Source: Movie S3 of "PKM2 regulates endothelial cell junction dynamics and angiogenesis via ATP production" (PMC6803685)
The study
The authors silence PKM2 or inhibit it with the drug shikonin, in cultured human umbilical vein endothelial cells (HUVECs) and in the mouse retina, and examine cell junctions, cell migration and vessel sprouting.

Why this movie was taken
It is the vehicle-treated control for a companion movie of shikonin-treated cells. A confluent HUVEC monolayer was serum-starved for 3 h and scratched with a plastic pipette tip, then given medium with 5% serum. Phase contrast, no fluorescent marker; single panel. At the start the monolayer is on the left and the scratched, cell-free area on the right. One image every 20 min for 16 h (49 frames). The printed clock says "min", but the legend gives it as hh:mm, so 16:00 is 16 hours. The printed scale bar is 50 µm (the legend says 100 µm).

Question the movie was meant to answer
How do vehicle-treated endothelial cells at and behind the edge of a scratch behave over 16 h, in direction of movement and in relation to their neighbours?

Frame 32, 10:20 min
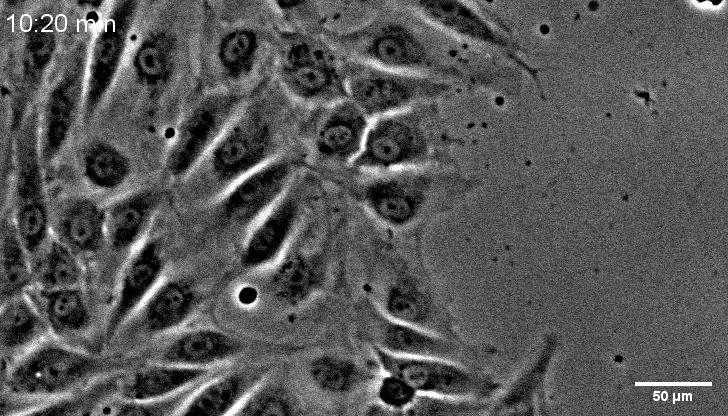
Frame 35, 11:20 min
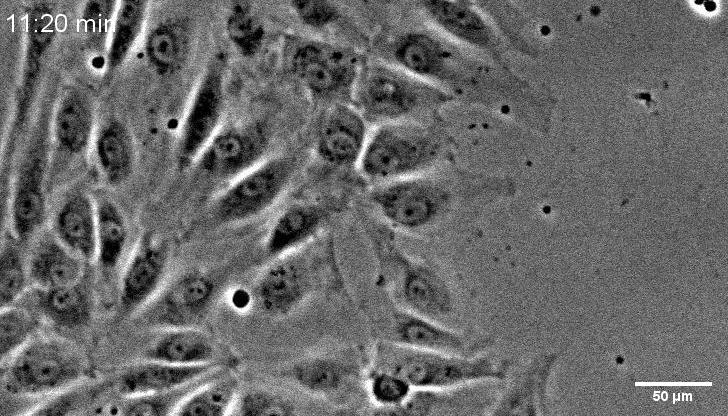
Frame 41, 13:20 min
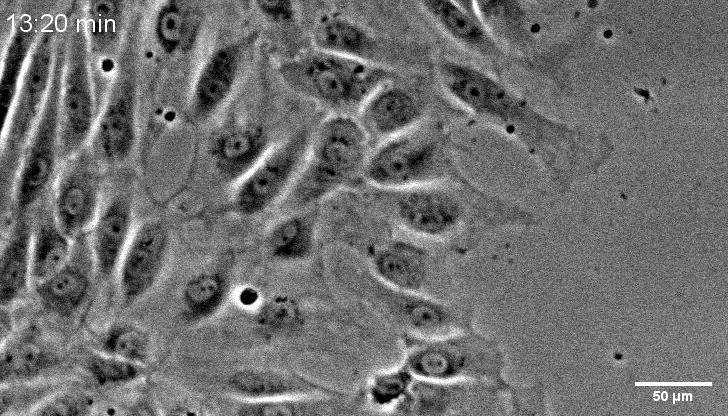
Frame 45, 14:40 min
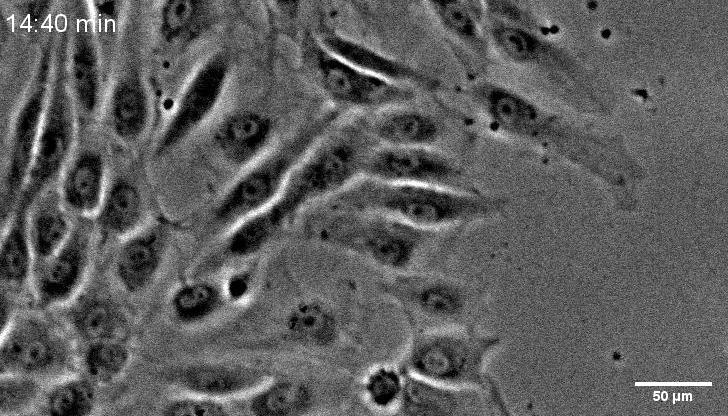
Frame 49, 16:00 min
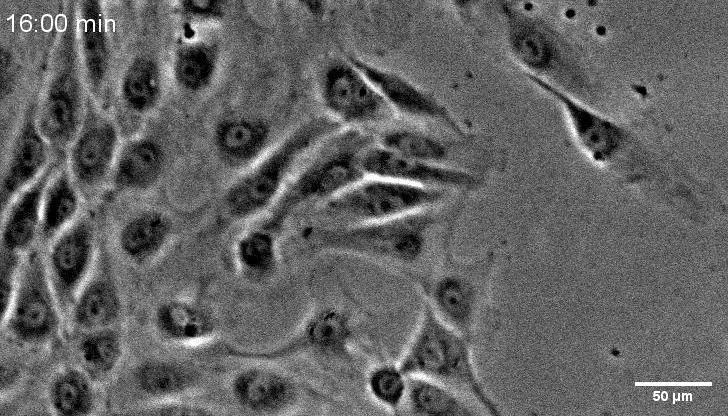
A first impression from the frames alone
An endothelial cell appears to take up a cell-sized round body late in the movie. Seen: the round body, roughly 12 µm across, lies on or in the sheet from 00:00. A neighbouring cell comes close by about 12:20 and is compact, with dense cytoplasm, from about 13:40. At 14:40 the body looks briefly angular beside this cell, and at 15:00 it is round again. By 15:20 the free body is gone; the cell now contains or carries a black mass next to a bright area, with a bright outer rim. At 16:00 a smaller black inclusion remains in the cell outline. The body covered roughly 20–25 µm toward the cell in the last step, while the nucleus hardly moved. Known: endothelial cells can phagocytose apoptotic bodies and particles. Inference: this may be non-professional engulfment after hours of contact, with shrinkage or compaction afterwards. The notes do not mention it. An overlying body that flattened or burst is an alternative, as phase contrast gives no depth.

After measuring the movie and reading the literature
An endothelial cell may swallow a round body
In one control cell sheet, one 10-micrometre round body that had been followed for 15 hours vanished within 20 minutes as a smaller dark mass appeared in the neighbouring vessel-lining cell, which looks like the already known uptake of debris by such cells, although the movie cannot show whether the body is inside.

Endothelial cells can clear dead neighbours and debris. The question is whether one round black body in this vehicle-treated scratch movie was eaten or merely came to lie on a cell. The decisive tests, depth, a membrane label and a marker on the body, do not exist for this movie, so being inside is inferred.

The event itself is in the pixels: one body, one cell, in one of four scratch movies examined. A dark sphere with a bright halo, about 10 µm across, is present through frame 46 (15:00), usually shifting about 5 px per frame. At 14:40 it moves 18 px toward a compact cell and looks teardrop-shaped; at 15:00 it is round again. At 15:20 no such free body is in the field: the match to its own image falls from 0.98 to the level of unrelated spots. In that interval the compact cell gains a black mass and a bright outer crescent. At 15:40 and 16:00 this is a round inclusion within the cell outline, with core area 107 and then 95 px against about 140-148 before. Fixed debris moves far less than the body. The body is smaller than a cell, and the nucleus does shift somewhat.

Several measurements count against a firm reading. The body's ring also broke at frame 45 and recovered at 46. A smaller particle riding on a front cell shows a similar one-sided rim, so the rim does not prove uptake. Core area of the free body also dipped transiently in frames 3, 26 and 36, and that of the particle varies, so shrinkage is weak evidence. A cell at the lower front carries a dark mass with no free body seen entering. A body that floated out of view would also be missing from the field. What still favours engulfment is timing, place, the preceding shift and a rounded inclusion that persists for three frames. I put engulfment at 50%, surface carriage at 30% and coincidental detachment at 15%.

None of three sister movies gave the same discrete event; in S1 one debris clump becomes halo-free granules beside nuclei. Vehicle and shikonin cannot be compared.

The authors do not mention it in the passages searched, the movie legends, Supplementary Figure S4 or Figure 4. The behaviour is known: HUVECs given dead HUVECs formed cell-in-cell structures at 5.1%, against 0.3% with live ones, and a review cites uptake of apoptotic bodies by HUVECs. What is left is a single, unlabelled, possible example of known biology.

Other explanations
(1) Body bound to the upper surface and carried over the cell as its edge retracts: about 30%. For: a roughly 4 µm particle rides on a front cell with a one-sided rim in frames 43-45, more ring when left behind in 46 (0.75), one-sided again in 47-49; the compact cell retracts and an arc and clear area open beside it in 48-49. Against: weakly, the fall in core area from about 140-148 to 95 px; the riding particle shows no such lasting fall where it can be isolated (at -60: 41, 36, 51, 49, 40, 36 px in frames 41-46; 40 in 49). It is smaller, so it is not a size-matched control.
(2) The body detaches and floats out of field while a dark mass arises independently in the compact cell: about 15%. For: floating debris enters and leaves this field in other frames, and the lower-front cell carries a dark mass, in frame 8 with a bright rim, with no free body seen. Against: needs two coincident events in one 20 min interval. Absence of the body from the field does not count against it.
(3) Body flattens or bursts: under 5%; a round dense core persists.
(4) Drift, focus or splice artefact: under 2%.

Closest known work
Nearest: PMC6695441 (opened, passages read). First-passage HUVECs given heat-killed HUVECs formed 5.1% cell-in-cell structures against 0.3% with viable cells after 5 h. Same cell type and kind of event; differs in fixed two-colour endpoints, whole cells, strict criteria and no scratch.
PMC9127206 (opened, passages read): review citing HUVEC uptake of apoptotic bodies within 1.5 h and digestion by 3 h (Xie et al., not opened), and uptake by liver endothelial cells within 60 min (Dini et al., not opened).
PMC4859537 (opened, passages read): HUVECs take up bacteria and 2 µm beads by a formin-dependent phagocytosis-like process; smaller cargo.
PMC5712531 (not opened; opening seen in search): endothelial and other non-professional phagocytes known to engulf apoptotic cells for half a century.
Left as new: only the circumstance, one possible uptake in unlabelled phase contrast behind a scratch edge after 15 h. No new mechanism.

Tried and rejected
Phase-correlation drift (up to -31 px) was rejected because moving front cells dominate it; fixed-debris templates replaced it. A detector for haloed round bodies in four movies gave mostly static debris and no second clean event; an S4 candidate stayed a visible dark clump beside its cell, and a main-movie candidate stayed visible to frame 49. Halo loss was rejected as proof of uptake, and core shrinkage was demoted to weak evidence because free-body and riding-particle areas also vary. Absence from the field was withdrawn as evidence against detachment. The detector is not a validated event counter, so no vehicle-shikonin comparison is made.

